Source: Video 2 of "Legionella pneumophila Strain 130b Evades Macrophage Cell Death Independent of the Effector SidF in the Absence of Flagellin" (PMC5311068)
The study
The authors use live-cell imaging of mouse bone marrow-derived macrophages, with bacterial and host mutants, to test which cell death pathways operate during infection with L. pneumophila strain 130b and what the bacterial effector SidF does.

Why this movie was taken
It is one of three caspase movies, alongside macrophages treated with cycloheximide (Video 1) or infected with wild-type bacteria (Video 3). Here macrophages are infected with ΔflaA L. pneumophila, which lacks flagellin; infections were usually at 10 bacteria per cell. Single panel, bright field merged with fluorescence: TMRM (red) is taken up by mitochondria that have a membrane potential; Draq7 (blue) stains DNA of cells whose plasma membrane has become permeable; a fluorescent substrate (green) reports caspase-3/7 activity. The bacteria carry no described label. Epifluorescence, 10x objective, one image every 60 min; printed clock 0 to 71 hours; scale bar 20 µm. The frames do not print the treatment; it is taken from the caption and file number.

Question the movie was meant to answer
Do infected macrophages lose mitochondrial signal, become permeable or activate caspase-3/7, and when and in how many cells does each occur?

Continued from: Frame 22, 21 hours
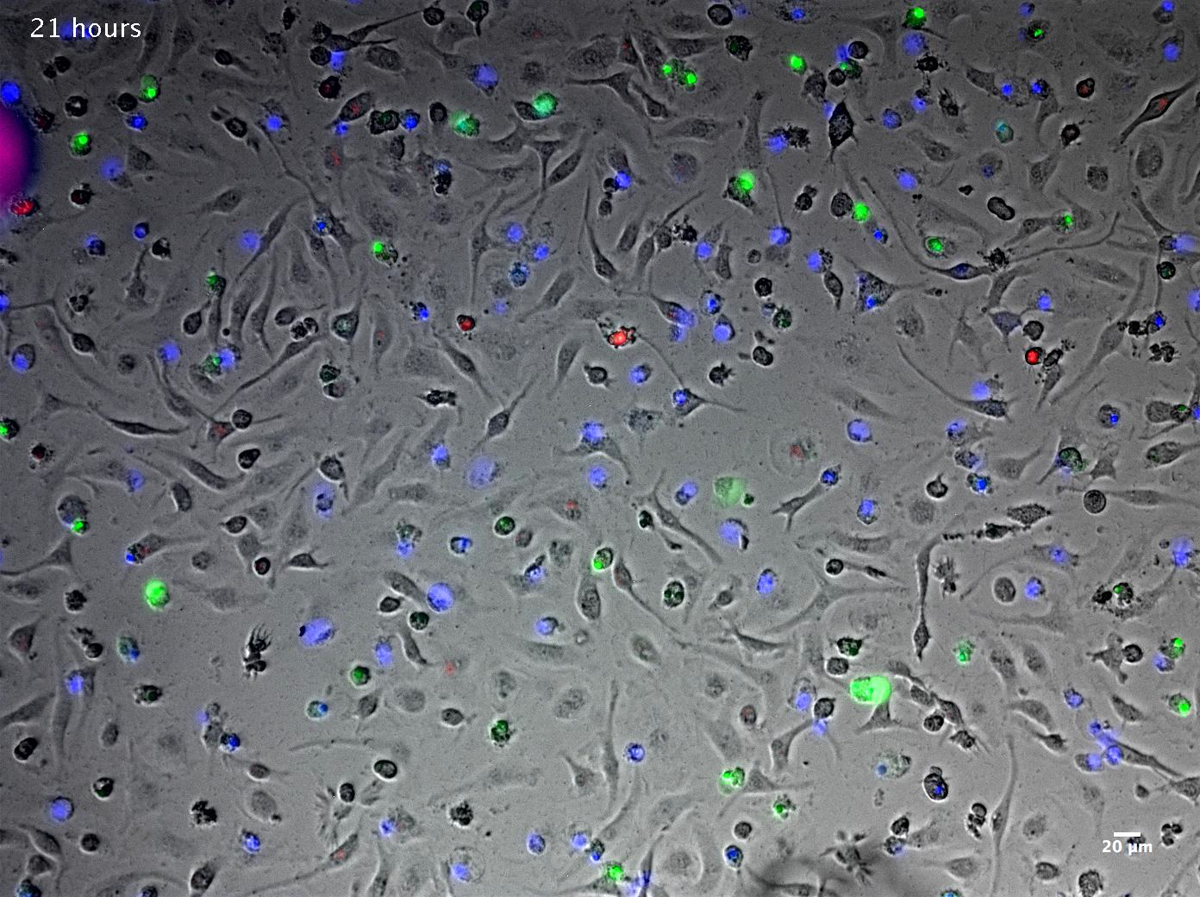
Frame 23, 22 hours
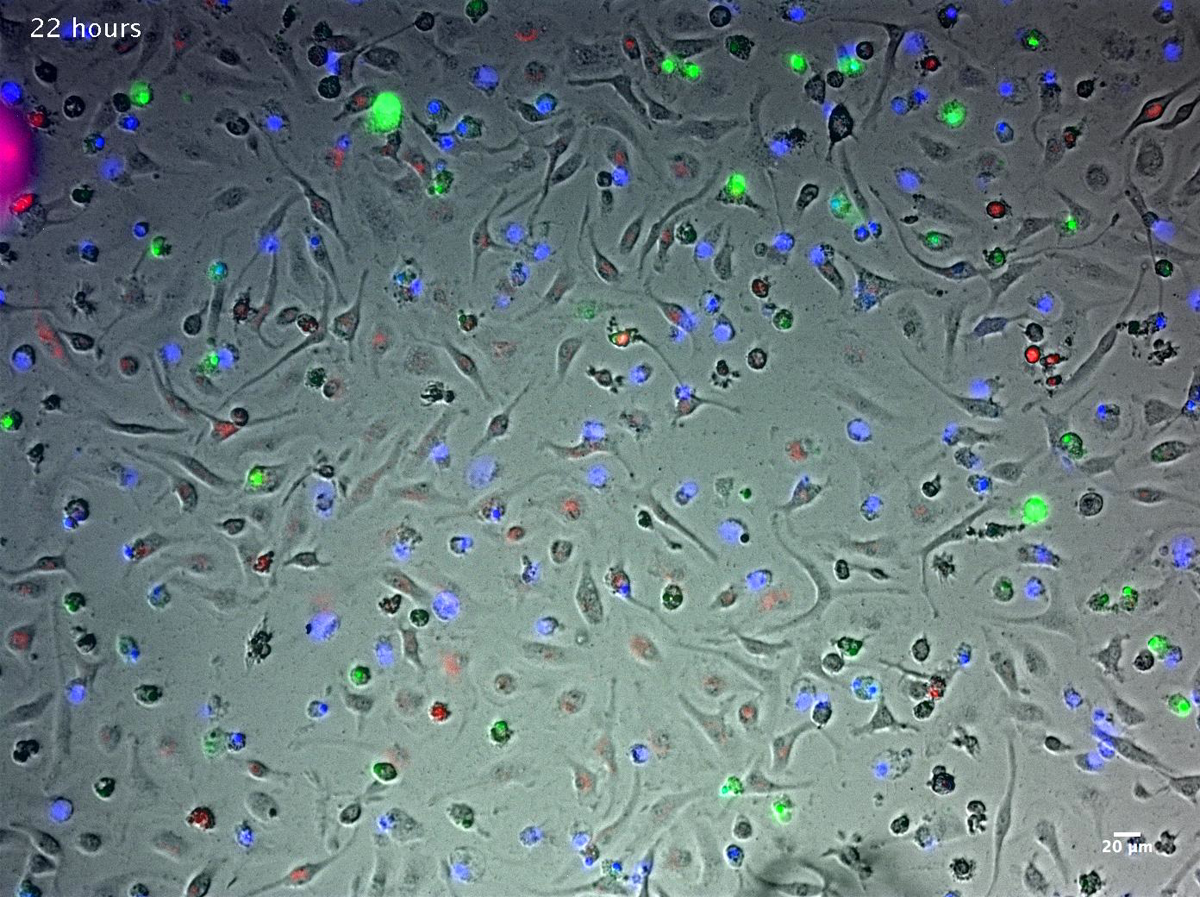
Apoptosis continues its cell-by-cell turnover. The ballooned, strongly caspase-3/7-positive cell from 21 hours now admits Draq7 and has lost most of its substrate signal, so swelling preceded membrane failure and probably marks the step into secondary necrosis. Several other positive cells also become Draq7-positive, some briefly carrying both markers. A rounded cell with only faint signal an hour ago now glows and looks swollen, while another dark rounded cell becomes knobbly and caspase-positive, so new entries keep pace with losses.

The blebbed cell that had kept TMRM now shows substrate signal beside reduced but remaining TMRM, still excluding Draq7. Here blebbing came first, and caspase activation did not wait for complete loss of mitochondrial potential; some mitochondria probably remain polarised.

TMRM is again visible around the nucleus in many spread macrophages. Even if imaging intensity changed, the perinuclear pattern argues that these survivors had kept polarised mitochondria during the dim hours. Most still exclude Draq7 and show no caspase signal.

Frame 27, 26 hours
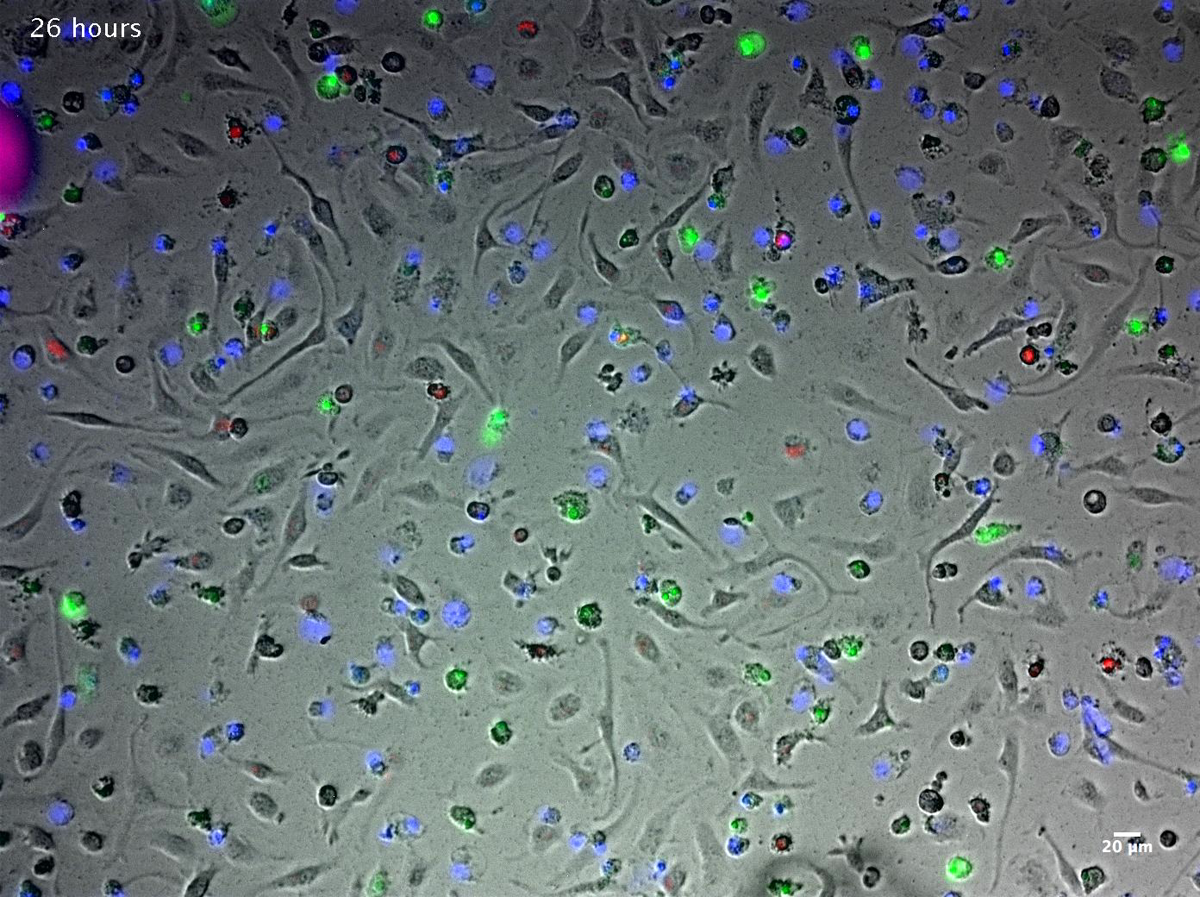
Spread, polarised macrophages are now seen collapsing into apoptosis within about two hours. One spindle-shaped cell with perinuclear TMRM at 22 hours is rounded and knobbly at 23, strongly caspase-3/7-positive by 24, and swollen but still without clear Draq7 at 26. Another holds TMRM while spread at 24, blebs and loses it at 25, and gains caspase signal at 26. Here potential loss precedes detectable substrate cleavage, as expected if mitochondrial permeabilisation releases cytochrome c to activate caspases, though that step is not seen.

The strongly glowing cell from 22 hours admits Draq7 by 24. A cell carrying substrate signal and TMRM, probably the one described earlier, balloons at 25 and takes up Draq7 at 26, yet a TMRM-like spot remains. That weakens my reading that its mitochondria were still polarised: the spot could be residual dye or an attached fragment.

The balance has shifted: most newly permeable cells now carry caspase signal first, 16 of 23 followed. Yet lysis-like death continues. A compact, unblebbed cell becomes a Draq7-marked ghost at 24, and a dark spindle does so at 25 with only a trace of substrate. Draq7-marked bodies reach about 155, while many spread survivors still exclude it.

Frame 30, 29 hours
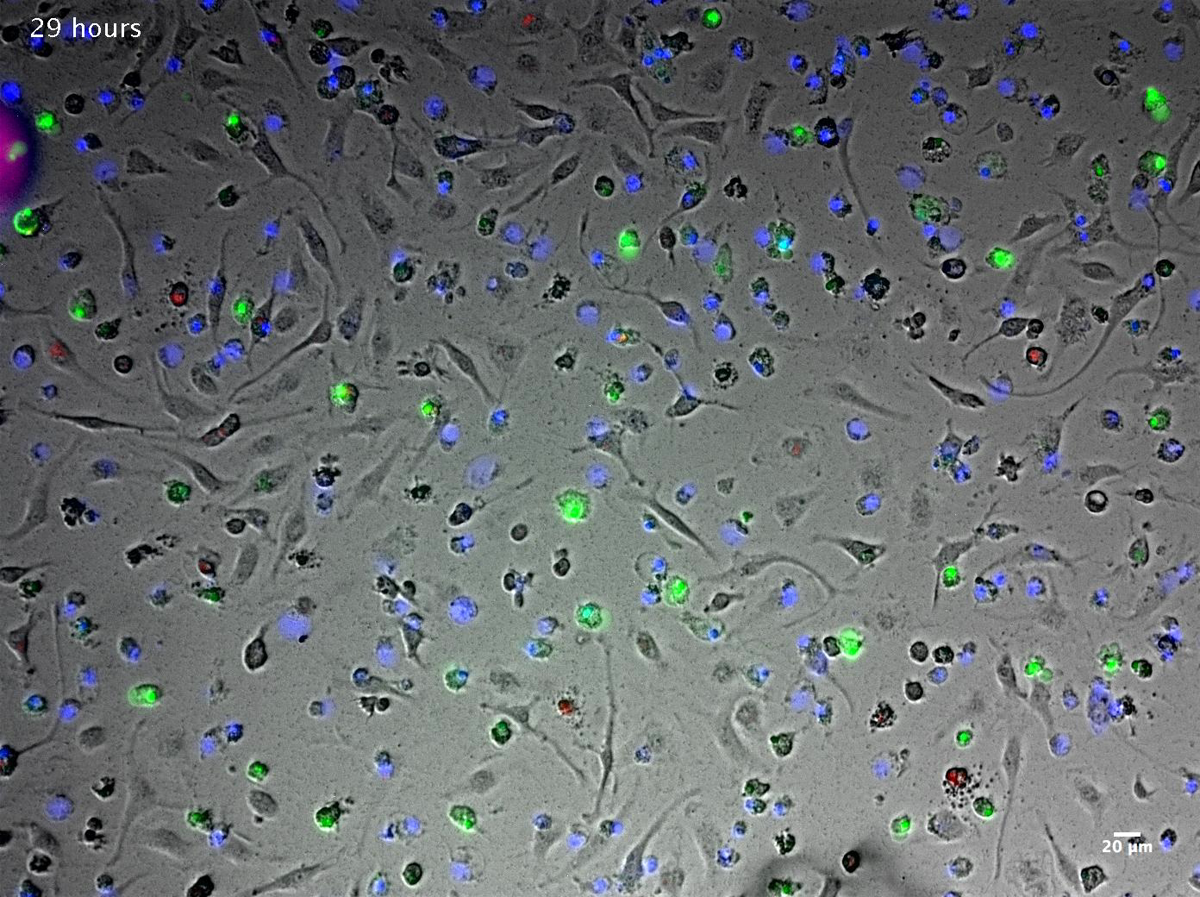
The macrophages keep dying by apoptosis, and the full sequence can be fast. An oval spread cell rounds with faint caspase-3/7 signal at 27 hours, is clearly positive at 28 and Draq7-positive at 29. Another blebs at 26, glows and balloons at 27, and admits Draq7 at 28. In contrast, one speckled cell stays caspase-positive and impermeable throughout, so the variable step is membrane failure, not just caspase activation.

A minority still skip the blebbed stage. A spindle-shaped macrophage holding TMRM at 26 hours is spread and dim at 27 and a Draq7-marked ghost at 28. Two more spread cells become pale, swollen ghosts at 29, with faint substrate signal appearing only as Draq7 enters. That looks lytic, though a caspase peak between frames is possible.

Two knobbly cells that looked TMRM-poor at 26 brighten by 28, then dim sharply at 29; one gains caspase signal, the other has none yet. Rounding probably concentrates mitochondria before they depolarise, so low TMRM in a blebbed cell need not be irreversible loss.

The bright TMRM-like spot I once read as polarised mitochondria persists three hours after Draq7 entry, so residual dye or debris is likelier. Many spread macrophages still exclude Draq7.

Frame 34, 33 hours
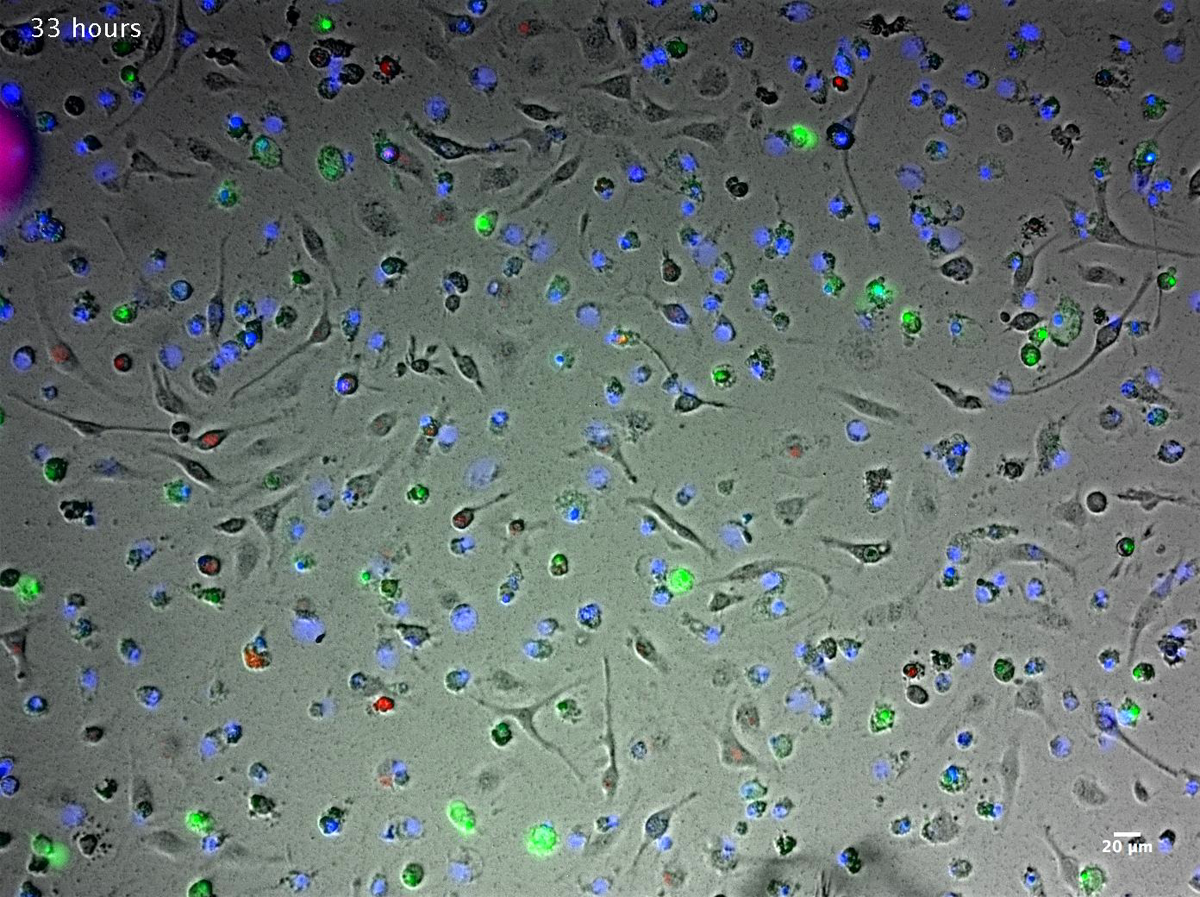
The macrophages keep dying by apoptosis, and these hours tighten the link between mitochondria and caspases. One knobbly cell rounds with intense TMRM at 31 and 32 hours, then at 33 carries caspase-3/7 signal with almost no TMRM. A neighbour brightens with TMRM at 32 and is caspase-positive at 33 with some TMRM left. Potential thus seems to collapse within about an hour of caspase activation, probably through mitochondrial permeabilisation, though hourly images cannot order the two precisely.

Membrane failure still varies. One cell glowing at 30 hours admits Draq7 by 31, whereas a large, strongly positive cell resists until 33, then loses most substrate signal as Draq7 enters. Two spread macrophages instead become ghosts directly, one at 30 hours with almost no substrate signal and one at 31 with faint signal and Draq7 together; about nine of 32 followed entries lack a caspase phase beforehand.

Corpse uptake gains support: a caspase-positive cell beside a TMRM-positive rounded macrophage becomes a Draq7 body by 32 and lies over or within that macrophage at 33. Overlap, or leakage of the rounded cell itself, remains possible. Draq7-marked bodies now far outnumber caspase-positive cells, yet many spread macrophages still exclude it.

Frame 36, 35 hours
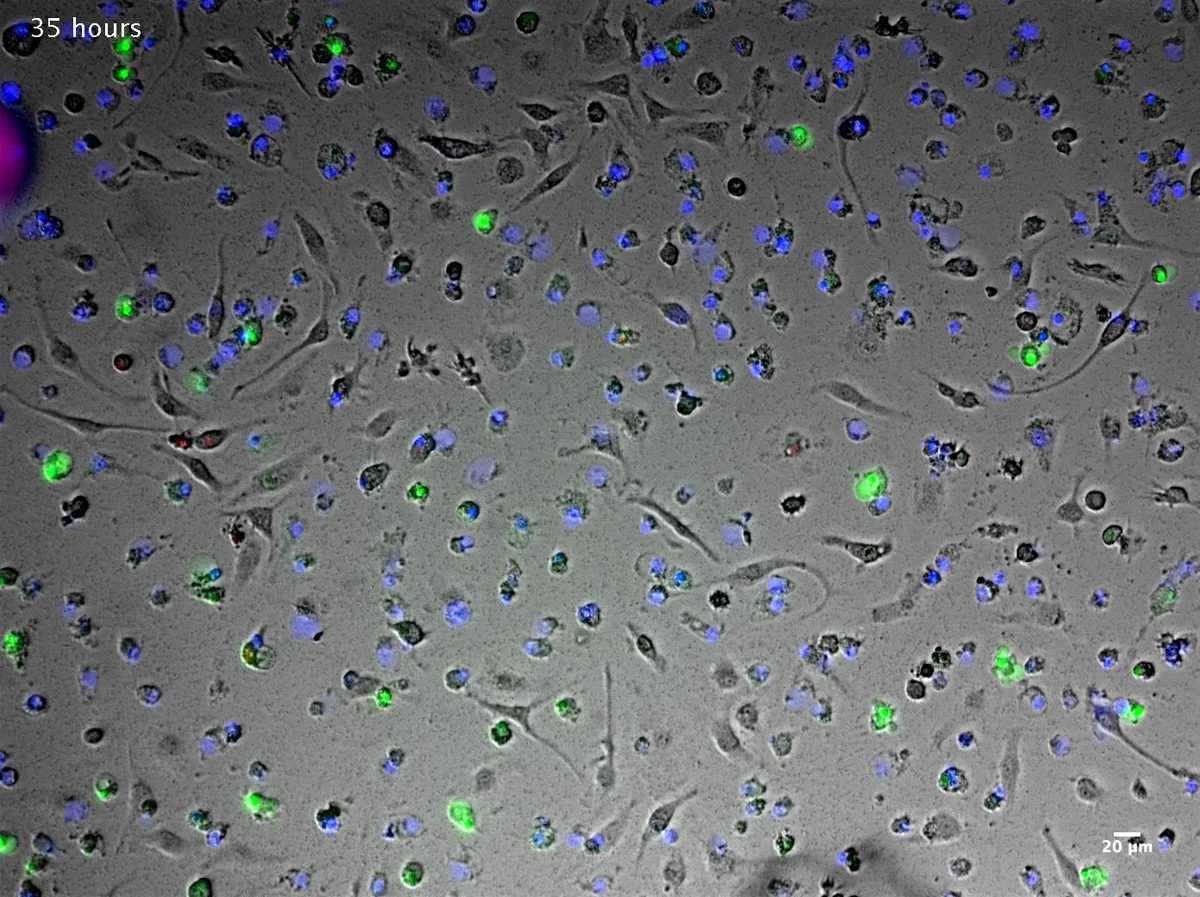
Apoptosis continues one macrophage at a time, and TMRM intensification followed by collapse looks increasingly like part of the sequence. A spread cell with weak TMRM contracts at 34 hours with intense TMRM, then at 35 is knobbly and caspase-3/7-positive with no visible TMRM. Another rounded, TMRM-bright cell gains substrate signal at 34 as TMRM falls, and glows brightly by 35 without Draq7. Two newly blebbed cells regain visible TMRM at 35 but show no caspase signal. Contraction probably crowds still-polarised mitochondria together before they depolarise, although the hourly images leave the order of depolarisation and caspase activation unresolved.

Caspase-positive cells then diverge. A dark knobbly cell gains faint signal at 34 and balloons brightly by 35. Two glowing, swollen cells lose most substrate signal as Draq7 enters, one by 34 and the other by 35, while several others remain positive and impermeable throughout. By contrast, a spread macrophage becomes a swollen, Draq7-marked ghost at 34 with no caspase signal, so lysis-like death persists as a minority. Many spread macrophages still exclude Draq7 and lack caspase signal; their weak TMRM at 35, alongside a darker background, does not establish depolarisation.

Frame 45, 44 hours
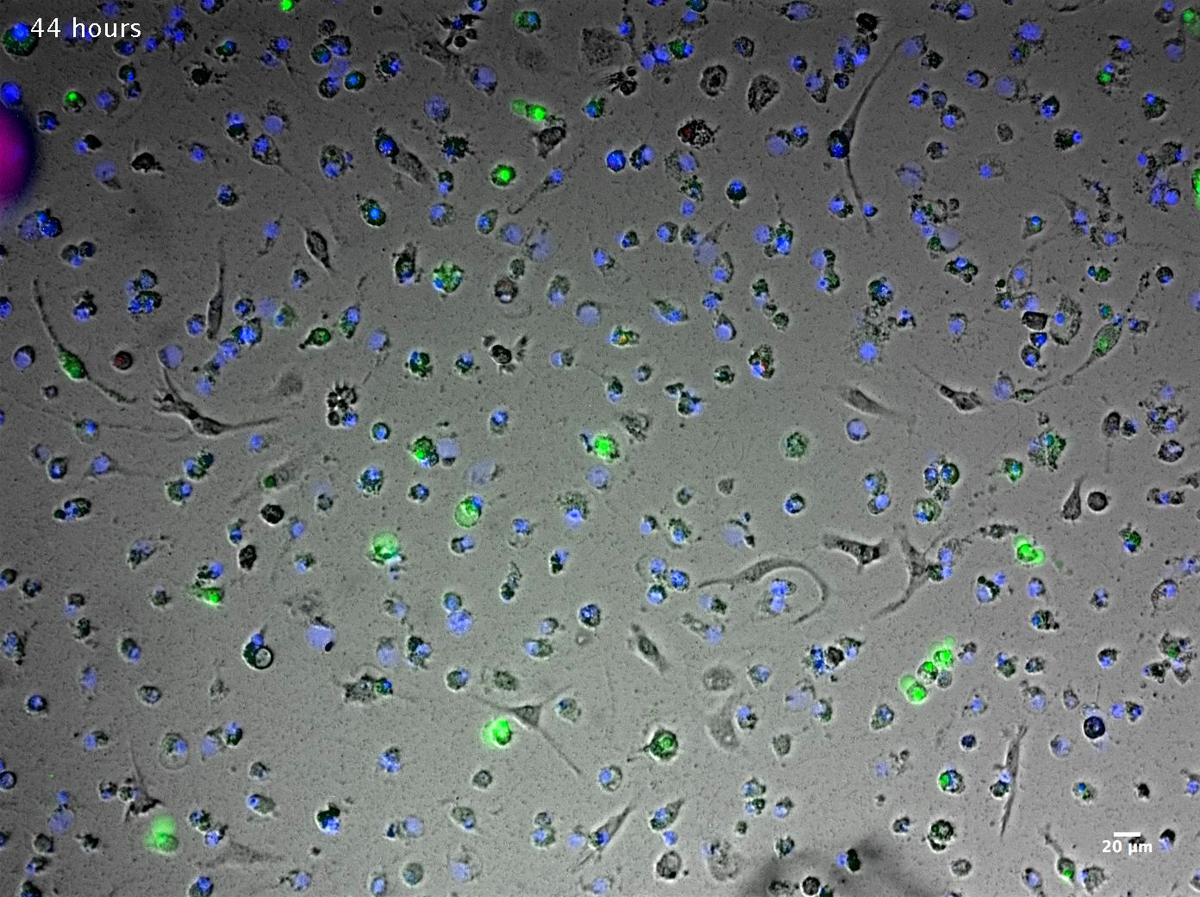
Both death routes keep draining a shrinking pool of survivors: by 44 hours spread cells are clearly sparser, and Draq7-positive bodies dominate. Apoptosis can be quick. One spread macrophage at 41 hours contracts with intense TMRM at 42 and is Draq7-positive with fading substrate signal by 44. Another rounded, TMRM-bearing cell at 42 is caspase-3/7-positive without visible TMRM at 44, again linking the two changes.

Membrane failure remains the variable step. One knobbly cell is caspase-positive at 36 hours and Draq7-positive by 38; another holds signal from 38 to 41 before leaking by 42. About 16 of 44 followed Draq7 entries still lack a caspase phase beforehand. At 36, 38 and 43 hours attached, unblebbed macrophages become ghosts in one hour, with at most faint substrate signal arriving alongside Draq7.

A spindle-shaped macrophage shows substrate signal from about 40 to 44 hours while still spread, so rounding does not always come first. Slow or sublethal caspase activity is possible, as is engulfed reporter. Such uptake does seem to occur: another spread macrophage holds a compact, substrate-positive sphere beside its clear, unlabelled nucleus. A spread cell carrying a Draq7 body keeps reshaping its processes, which favours a living cell holding a corpse.

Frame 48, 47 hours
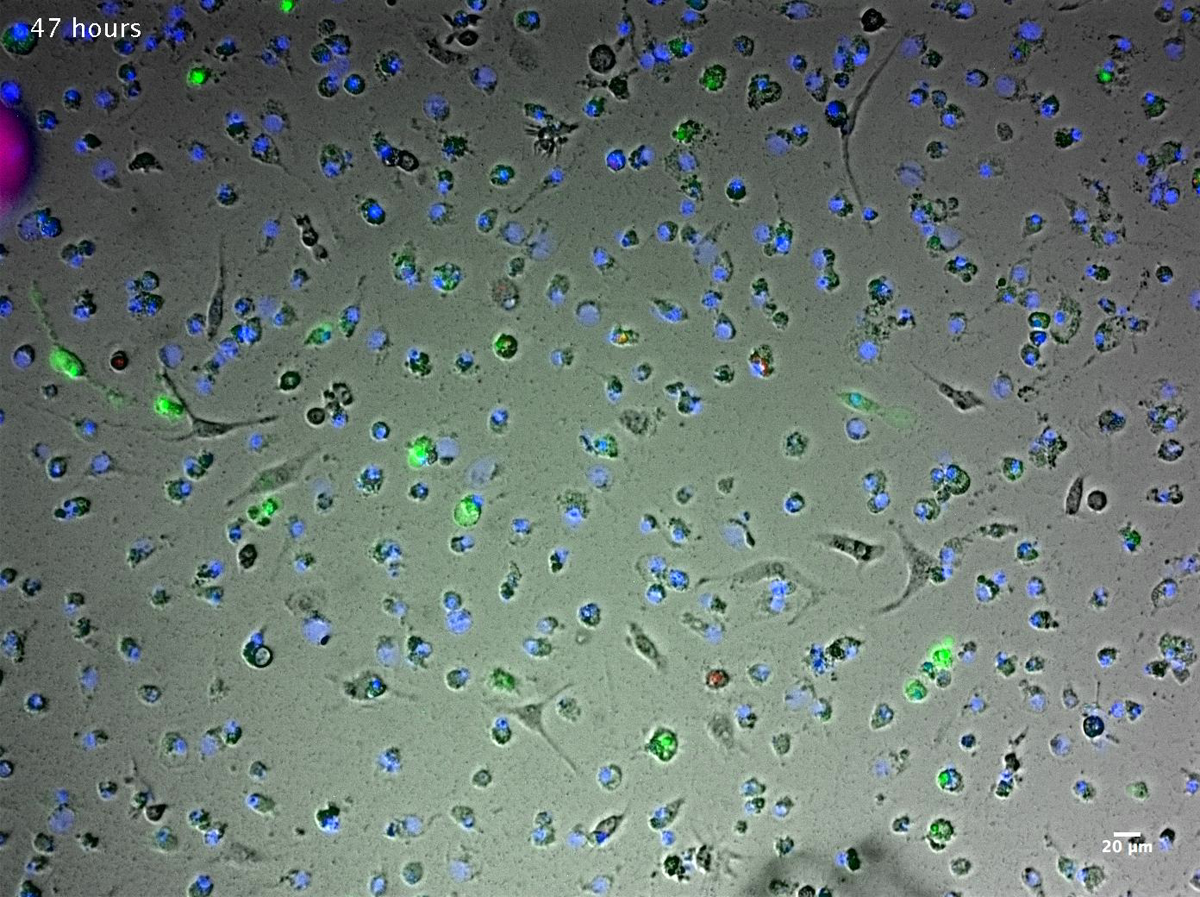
Macrophages are still entering apoptosis one at a time, but some now complete it without rounding. A spread spindle cell that was negative at 44 hours gains faint caspase-3/7 signal at 45, brightens at 46 and shows apparent Draq7 over its nucleus by 47, while still extended. The spindle cell already positive at 44 hours brightens through its processes but excludes Draq7. This rise exceeds the modest background increase and makes my suggestion of sublethal activity or engulfed reporter less likely. Incomplete actomyosin contraction or persistent adhesion may keep such cells spread.

Elsewhere the usual order recurs. A knobbly cell holds intense TMRM at 45 and 46 hours, then is caspase-positive without visible TMRM at 47. A blebbed cell loses its TMRM at 47 with no caspase signal yet, so depolarisation can come first. Three brightly glowing cells admit Draq7 and lose most substrate signal within an hour, by 45, whereas other positive cells keep their signal to 47. Few spread survivors remain.

